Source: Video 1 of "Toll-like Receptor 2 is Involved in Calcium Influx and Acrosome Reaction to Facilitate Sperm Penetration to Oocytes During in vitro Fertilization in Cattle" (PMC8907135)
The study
The authors pre-treat frozen-thawed bull sperm with an antagonist (CU-CPT22) or agonist (Pam3Cys) of the innate immune receptor TLR2, then test fertilization in vitro, binding to and penetration of the zona pellucida, motility, the acrosome reaction and intracellular calcium.

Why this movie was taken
It is listed as the vehicle control (0.1% DMSO, 30 min) for the antagonist-treated sperm. Motile swim-up sperm were washed, loaded with Fluo-4 AM (green, brighter when intracellular calcium is higher) and viewed by fluorescence microscopy at x200. Single panel, many sperm per field; the authors measured sperm heads. The calcium ionophore A23187 (1 µM) was added after five initial readings 1 min apart; images were then taken every 5 min, about 1 h in total. The printed clock runs from 00:00:00 to 01:00:00, apparently h:min:s; 17 frames, unevenly spaced in time. No scale bar visible in the frames supplied.

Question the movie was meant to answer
How does the Fluo-4 signal of vehicle-treated sperm behave over time, before and after ionophore is added?

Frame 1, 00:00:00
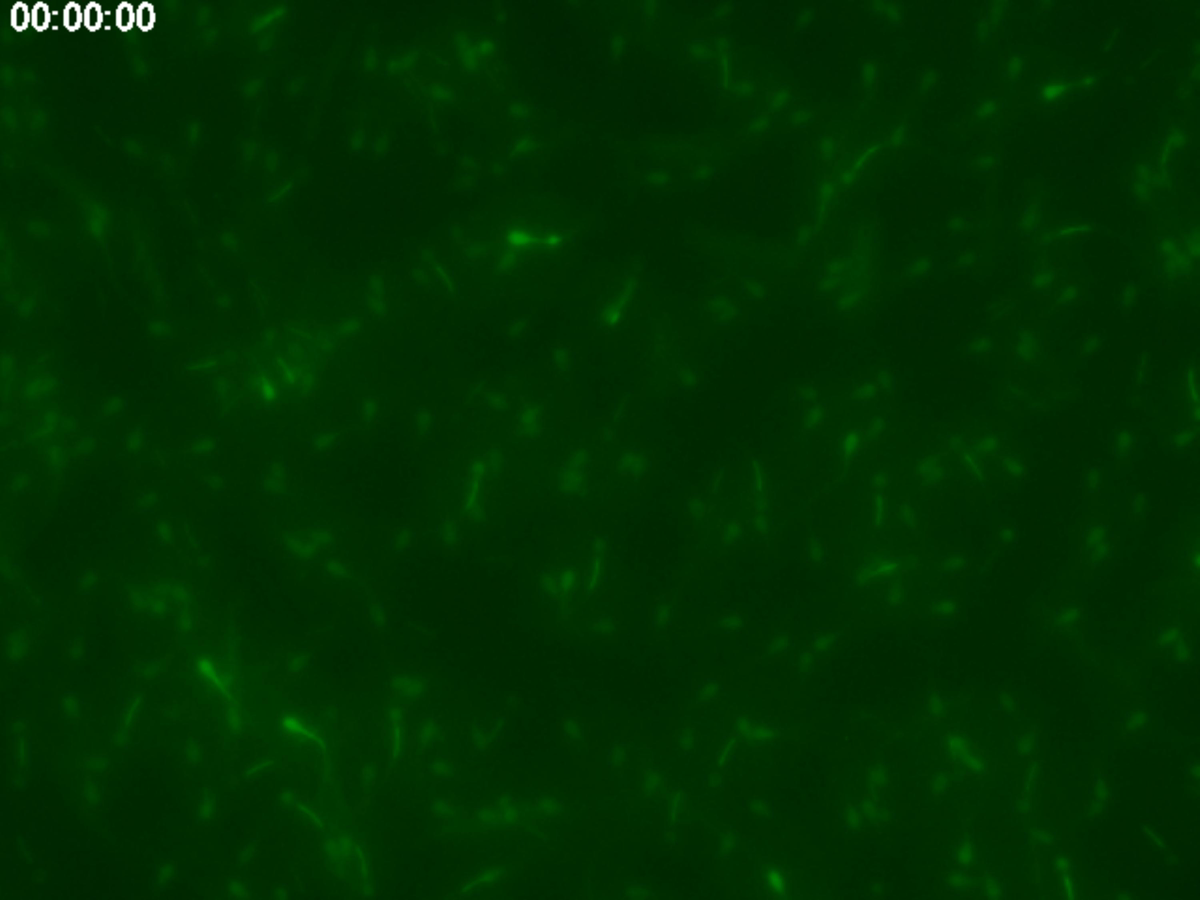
These are bull sperm, each built from a flat head carrying the nucleus and its acrosomal cap, a mitochondria-packed midpiece, and a long flagellum. In resting mammalian sperm, membrane pumps and exchangers hold cytosolic calcium very low. Entry, largely through CatSper channels in the flagellum, together with release from internal stores, changes the tail beat and helps trigger acrosomal exocytosis. The ionophore A23187 will bypass those channels by carrying calcium across membranes directly, so it tests how far the cells' calcium can rise and whether they can hold or clear it. These sperm received only DMSO, leaving TLR2 unblocked, and provide the reference for the antagonist.

At this first baseline reading, before ionophore, most sperm appear to be at low resting calcium: their oval heads give only faint Fluo-4 signal. The population is already uneven, though. A few heads are much brighter, and in many cells a slender rod beside a dim head, probably the midpiece, outshines it. That could reflect higher calcium there or dye concentrated in the mitochondrial region; Fluo-4 at one wavelength cannot separate calcium from dye loading. The bright heads may belong to capacitating cells or to sperm with freeze-thaw-damaged calcium control. Faint fan-shaped blurs are probably beating tails.

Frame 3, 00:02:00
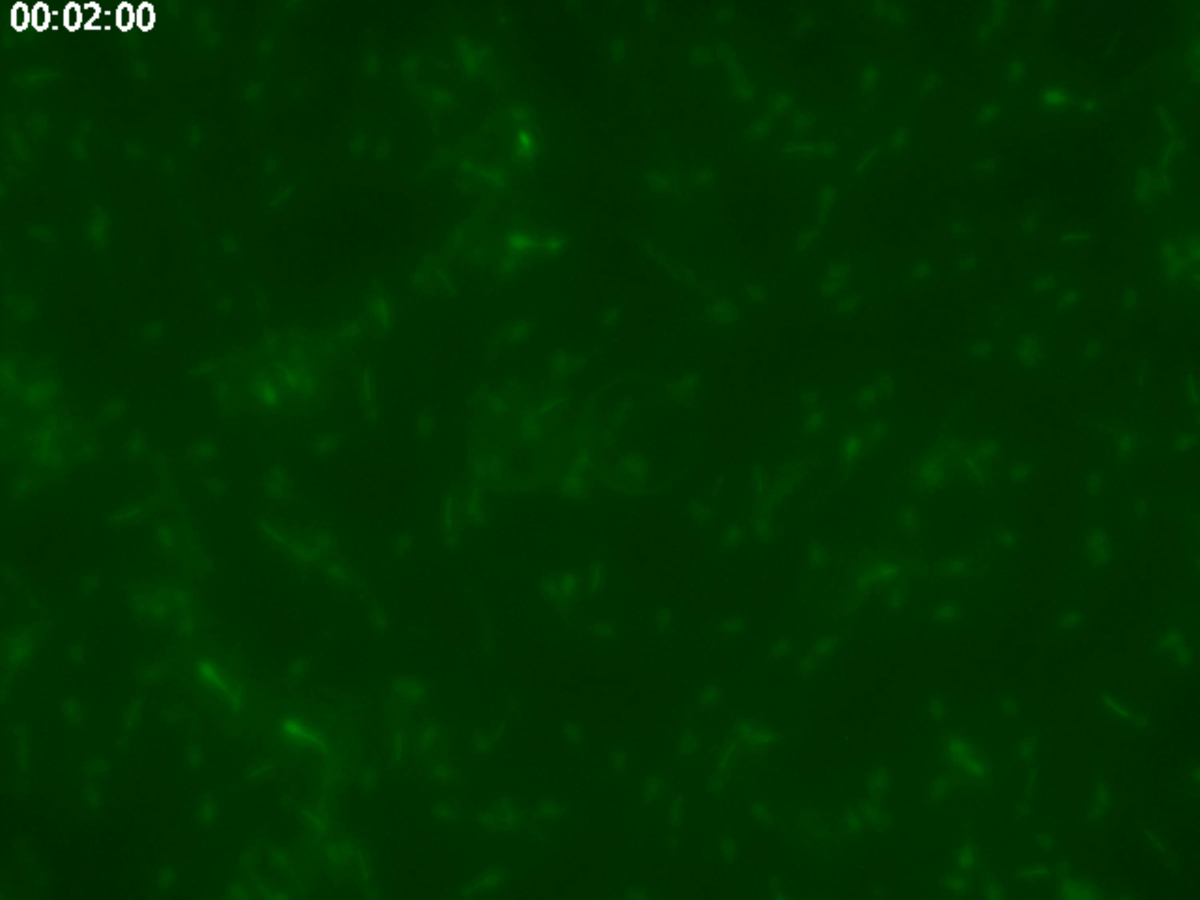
The sperm hold their resting calcium through these baseline minutes, with pumps and exchangers presumably balancing the small leak inward. No wave or synchronous rise passes through the population. Most heads stay in place and faint, and many look slightly dimmer while the background is a little higher. Bleaching, dye leakage or a small focus shift would explain that more simply than calcium clearance.

The brightest settled cells are still bright at every reading, including the pair of heads lying along one side of the field and the head with a second bright spot behind it. Their high signal is therefore sustained over minutes rather than a brief spike, which fits a stable difference in calcium control or dye load.

A few sperm remain free: one bright cell has left the centre, and another bright head now lies elsewhere, so local brightening can mean arrival rather than calcium entry. The broad faint discs and rings are probably out-of-focus objects above the settled layer, not a calcium response.

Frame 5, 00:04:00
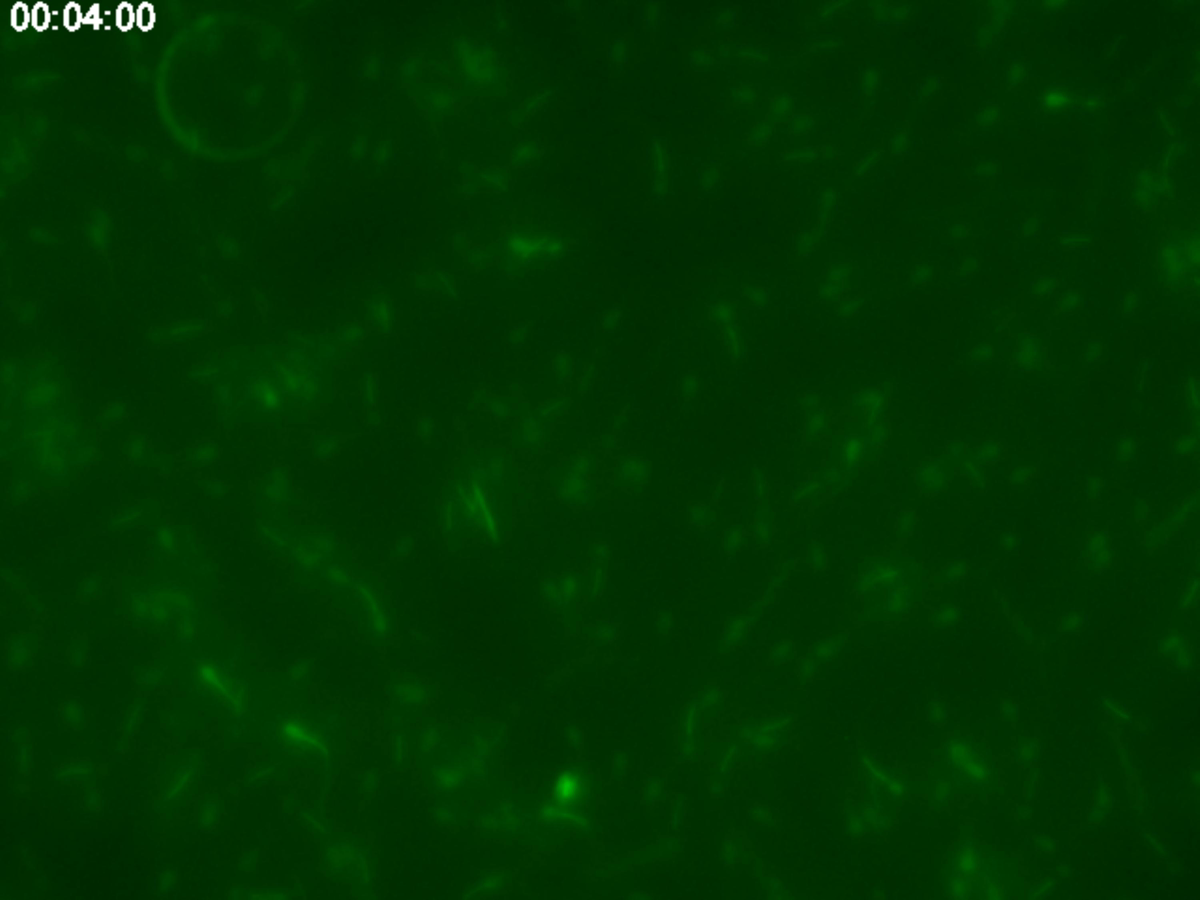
The vehicle-treated population is still holding its resting calcium at the fifth and, by the protocol, last reading before ionophore. Most settled heads remain as faint as before, and the persistently bright pair and the head with a second bright spot stay bright, so neither DMSO nor repeated imaging has set off a shared calcium rise.

What changes is mainly which cells are present. The bright head near the top has gone, while a curved, bright-tailed sperm has newly settled among the dim heads and stays for two readings. A rounded, very bright body appears in the lower part of the field where no matching dim head lay a minute earlier, so it probably drifted or swam in. It could be a sperm with failed calcium control or a different cell type.

The thin ring near one edge makes my earlier out-of-focus reading less certain: a sperm circling during the exposure could also trace it.

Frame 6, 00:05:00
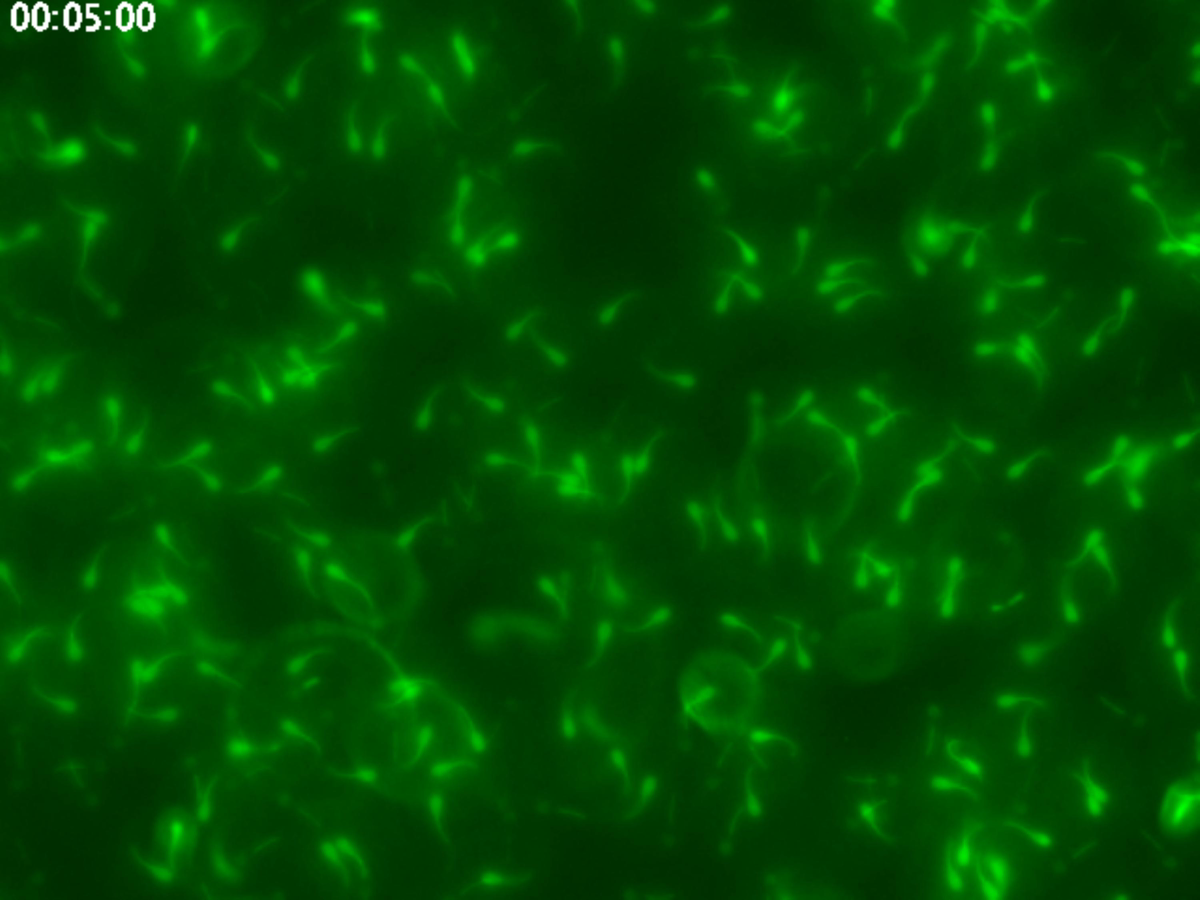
A23187 has almost certainly now been added, and calcium has flooded most of the settled population within one minute, far faster than the flat baseline could predict. The ionophore exchanges calcium for protons across membranes, so calcium runs down its steep gradient from the medium, probably joined by release from stores, faster than pumps can clear it. Apart from a small common shift of the field, most settled heads lie exactly where they lay a minute ago, so these are the same cells: their heads now give about five times the Fluo-4 signal above background. The spread across cells and the dark gaps between them argue against a simple exposure change.

The response also sorts the cells. The dim majority rise most. The persistently bright pair gain only about a third, so they were already near the level the others now reach. Many of the faint rods with a dim head stay faint, as if they hold little free dye; these are probably sperm whose membranes had already failed, with dye left around the mitochondria.

The signal in responders runs from the head into a curved, sharply imaged midpiece, so these cells probably beat little; in mouse sperm, A23187 abolishes motility [PMC5024339]. None of this shows acrosomal exocytosis.

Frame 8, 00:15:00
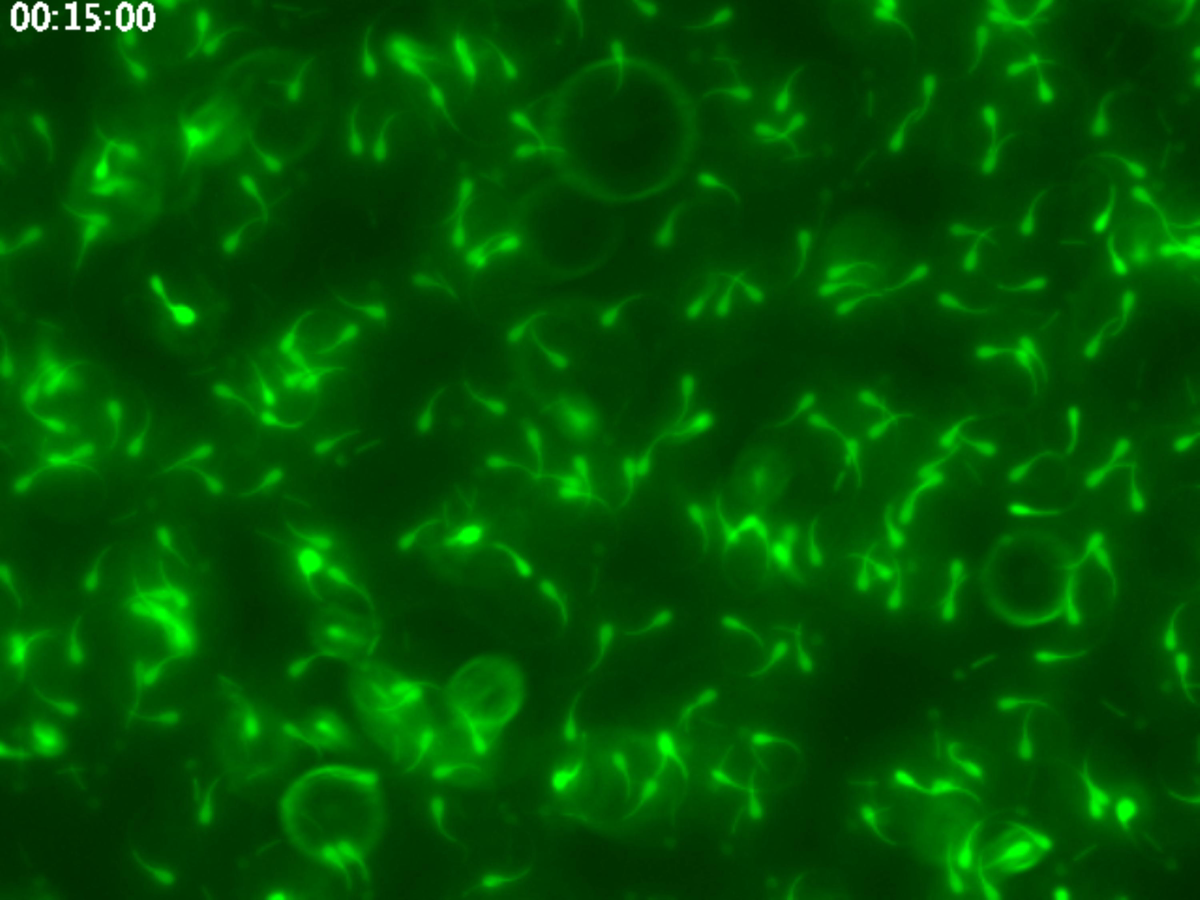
The sperm keep gaining Fluo-4 signal under the ionophore: settled heads are about a fifth brighter than ten minutes ago, and the gain survives when light is summed over a wider area around each head, so sharper focus is not the whole cause. Calcium entry probably still exceeds extrusion, although a drift in illumination or continuing dye conversion could contribute. Retained signal suggests that most plasma membranes remain sealed.

One cell already breaks ranks. Of the two persistently bright heads that lay along one side of the field before ionophore, one loses its head signal by 10 minutes and leaves a faint midpiece rod on its former line, while its partner stays bright. A sperm with high signal from the start may have had weak calcium control and failed early.

Many settled sperm keep the same midpiece curve across this interval, which suggests that their tails have stopped; unchanged head position says less, because most heads were already settled before the drug. Prolonged calcium overload probably stalls the axoneme or depletes ATP.

More cells join the layer, including a few with intensely bright heads. Most lie where no sperm was before; one lies over an existing head, so overlap or a late rise are both possible. The shifting rings and discs, some containing sperm-like shapes, are probably defocused cells drifting or swimming above.

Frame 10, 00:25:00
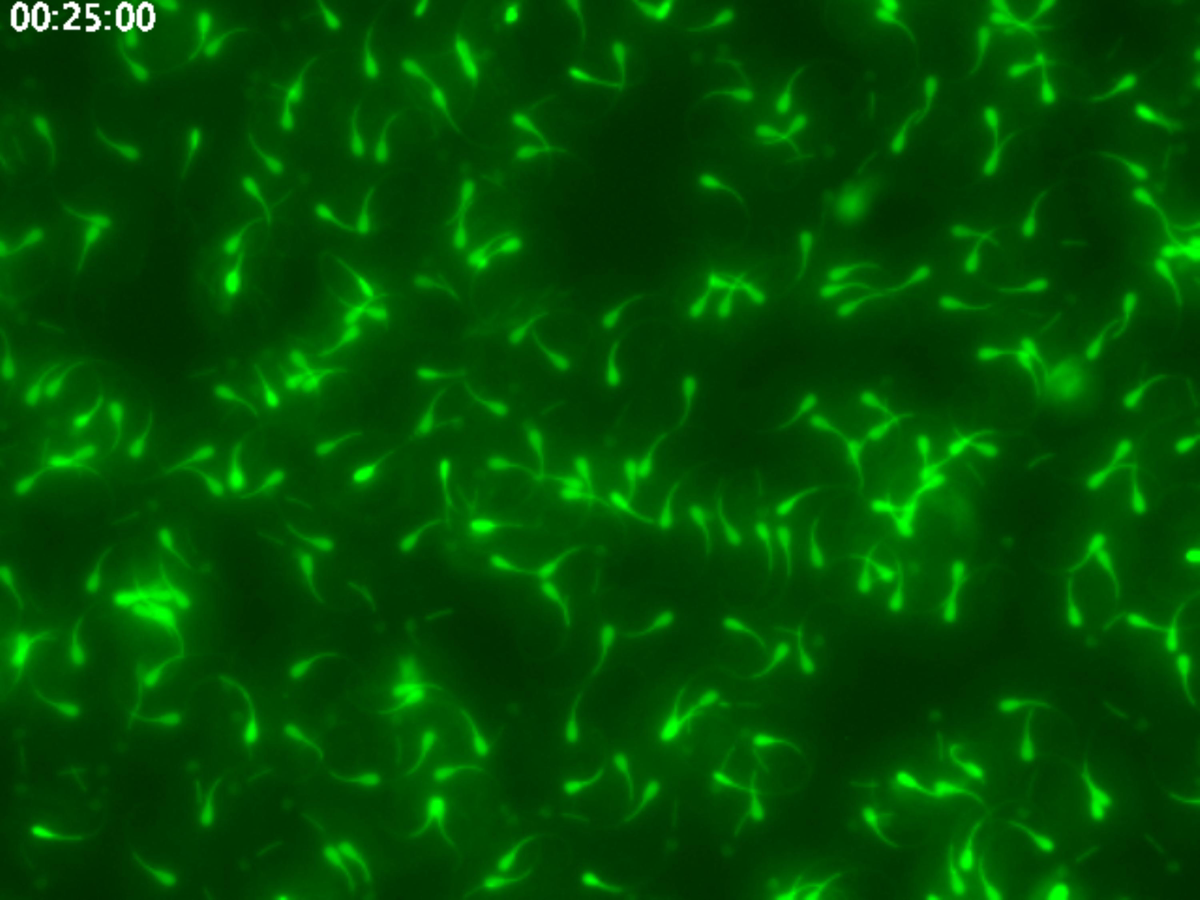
The sperm still gain signal at 25 minutes: the same settled heads are about 15 per cent brighter in Fluo-4 than at 15 minutes, with nearly all of them up, so neither clearance nor widespread dye loss is evident. The calcium load may still be climbing, with A23187 entry ahead of extrusion, but a shared drift in the imaging could produce part of so slow and uniform a change.

A few cells go the other way. By 20 minutes, a curved sperm left of the centre and another toward the right have lost their bright heads and kept only faint midpieces in place, while close neighbours stay bright. Membrane failure with dye escape would explain this better than bleaching.

The layer itself also changes. Most rings and discs have gone, while more sharply focused sperm lie among heads that have not moved. This supports reading them as defocused cells, many of which have probably sunk as the ionophore stopped their tails, although some may have drifted or swum away. Several newer arrivals are replaced between readings, so not every cell is fixed. The intensely bright heads mostly did not stay: one has left entirely, and where another overlay an existing head, a sperm of ordinary brightness remains, which favours overlap over a late calcium rise.

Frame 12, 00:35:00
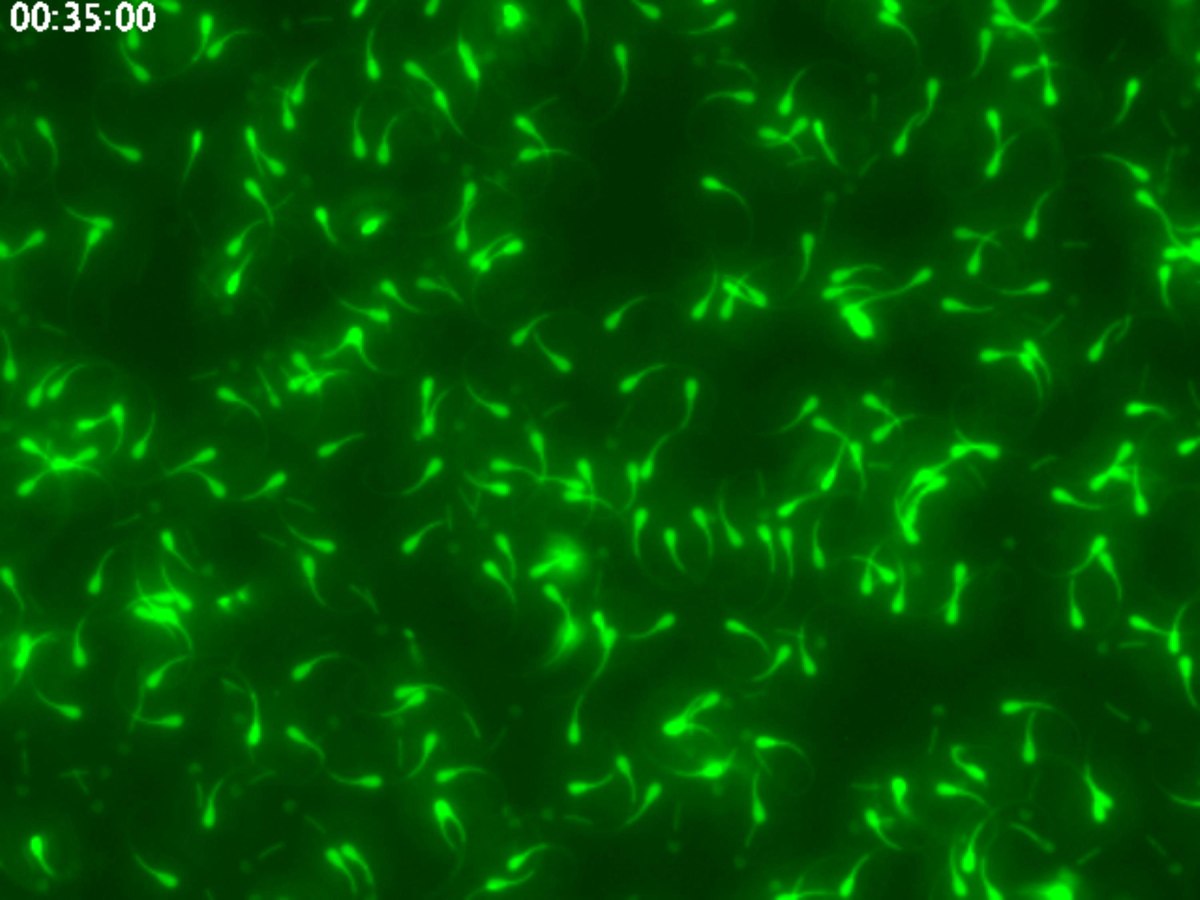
Most sperm hold a rising Fluo-4 signal at 35 minutes, about a fifth above that at 25 minutes, while a few more lose theirs where they lie. The clearest is a settled sperm below the centre whose bright head and curved midpiece shone at 25 minutes. By 30 minutes its head is down to about a third, and by 35 it is almost at background, leaving a faint midpiece rod along the same line. Others, including one toward the right edge, hold a bright head until 30 minutes and drop to a rod by 35.

The plasma membrane has probably failed in these cells, letting dye escape while some stays in or around the mitochondria. Bleaching should dim neighbours too, yet they brighten; calcium recovery is unlikely with A23187 present, though Fluo-4 alone cannot exclude it. This strengthens the leaky-cell explanation for the faint rods seen earlier. Acrosomal exocytosis could accompany such loss but is not shown.

Other sperm still arrive, leave or turn, and new intensely bright bodies appear among the settled cells. These bodies are arrivals or overlaps, separate from the slow shared rise, part of which may come from the imaging.

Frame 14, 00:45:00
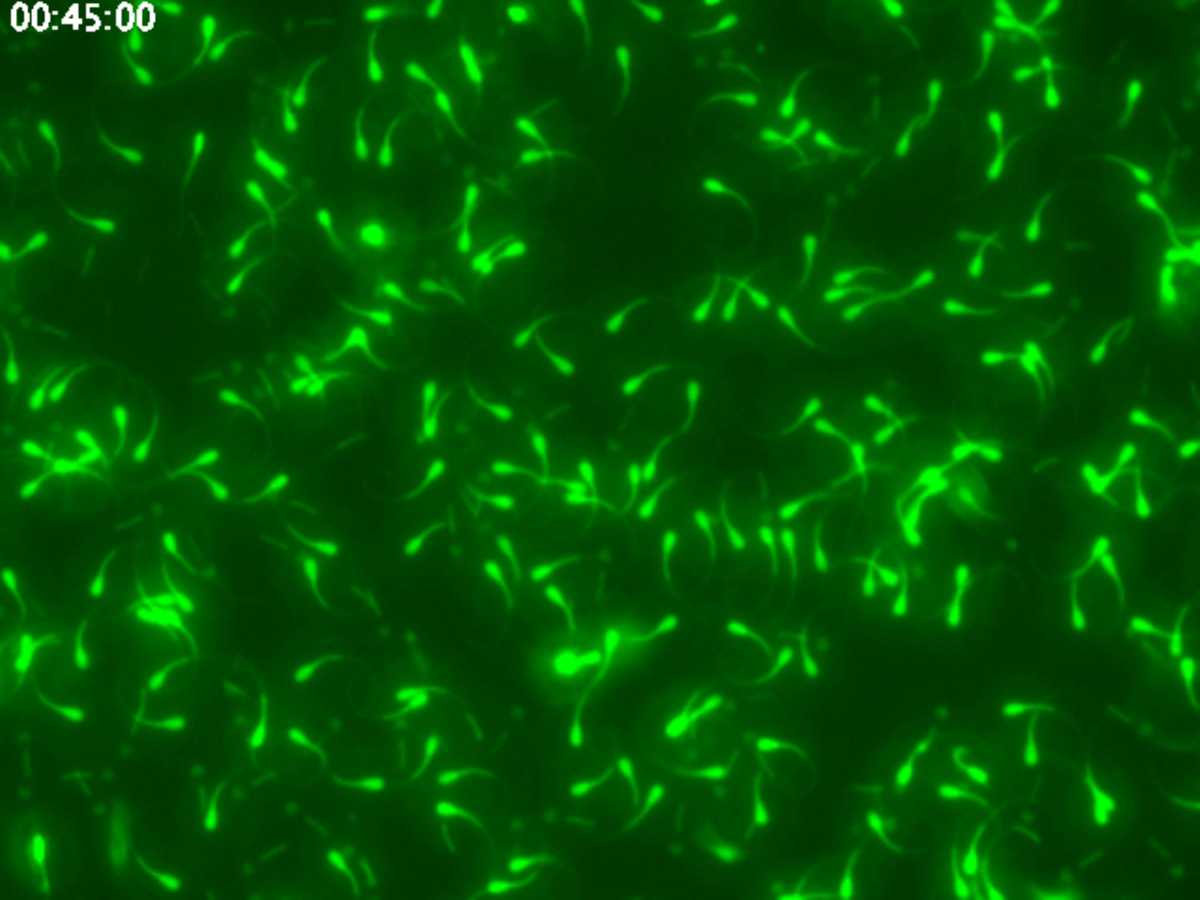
Most sperm still hold their ionophore-driven calcium load at 45 minutes, with head signal up by about a tenth since 35, but others continue to lose Fluo-4 one cell at a time. One of a side-by-side pair near the bottom left dropped to a rod by 40 minutes. By 45, one member of a crossed pair near the left edge, a lone sperm left of the centre and one of another close pair near the bottom had done the same; the paired ones failed beside partners that stayed bright.

Most of these changes fit within one five-minute gap, but not all. One head left of the centre had been fading since 30 minutes and shrinks to a remnant across this whole interval, and one of a crossed pair toward the upper right begins to dim. So cells fail at different times and speeds, as a sudden rupture or a slow leak would produce. Prolonged calcium overload, perhaps through phospholipases or mitochondrial failure, may damage the membrane; freeze-thaw injury could make some cells fail sooner. The bright partners argue against bleaching.

A few sperm pivot around their heads, from residual beating or flow. The intensely bright body right of the upper centre disappears without leaving a rod there, which suggests movement rather than dye loss.

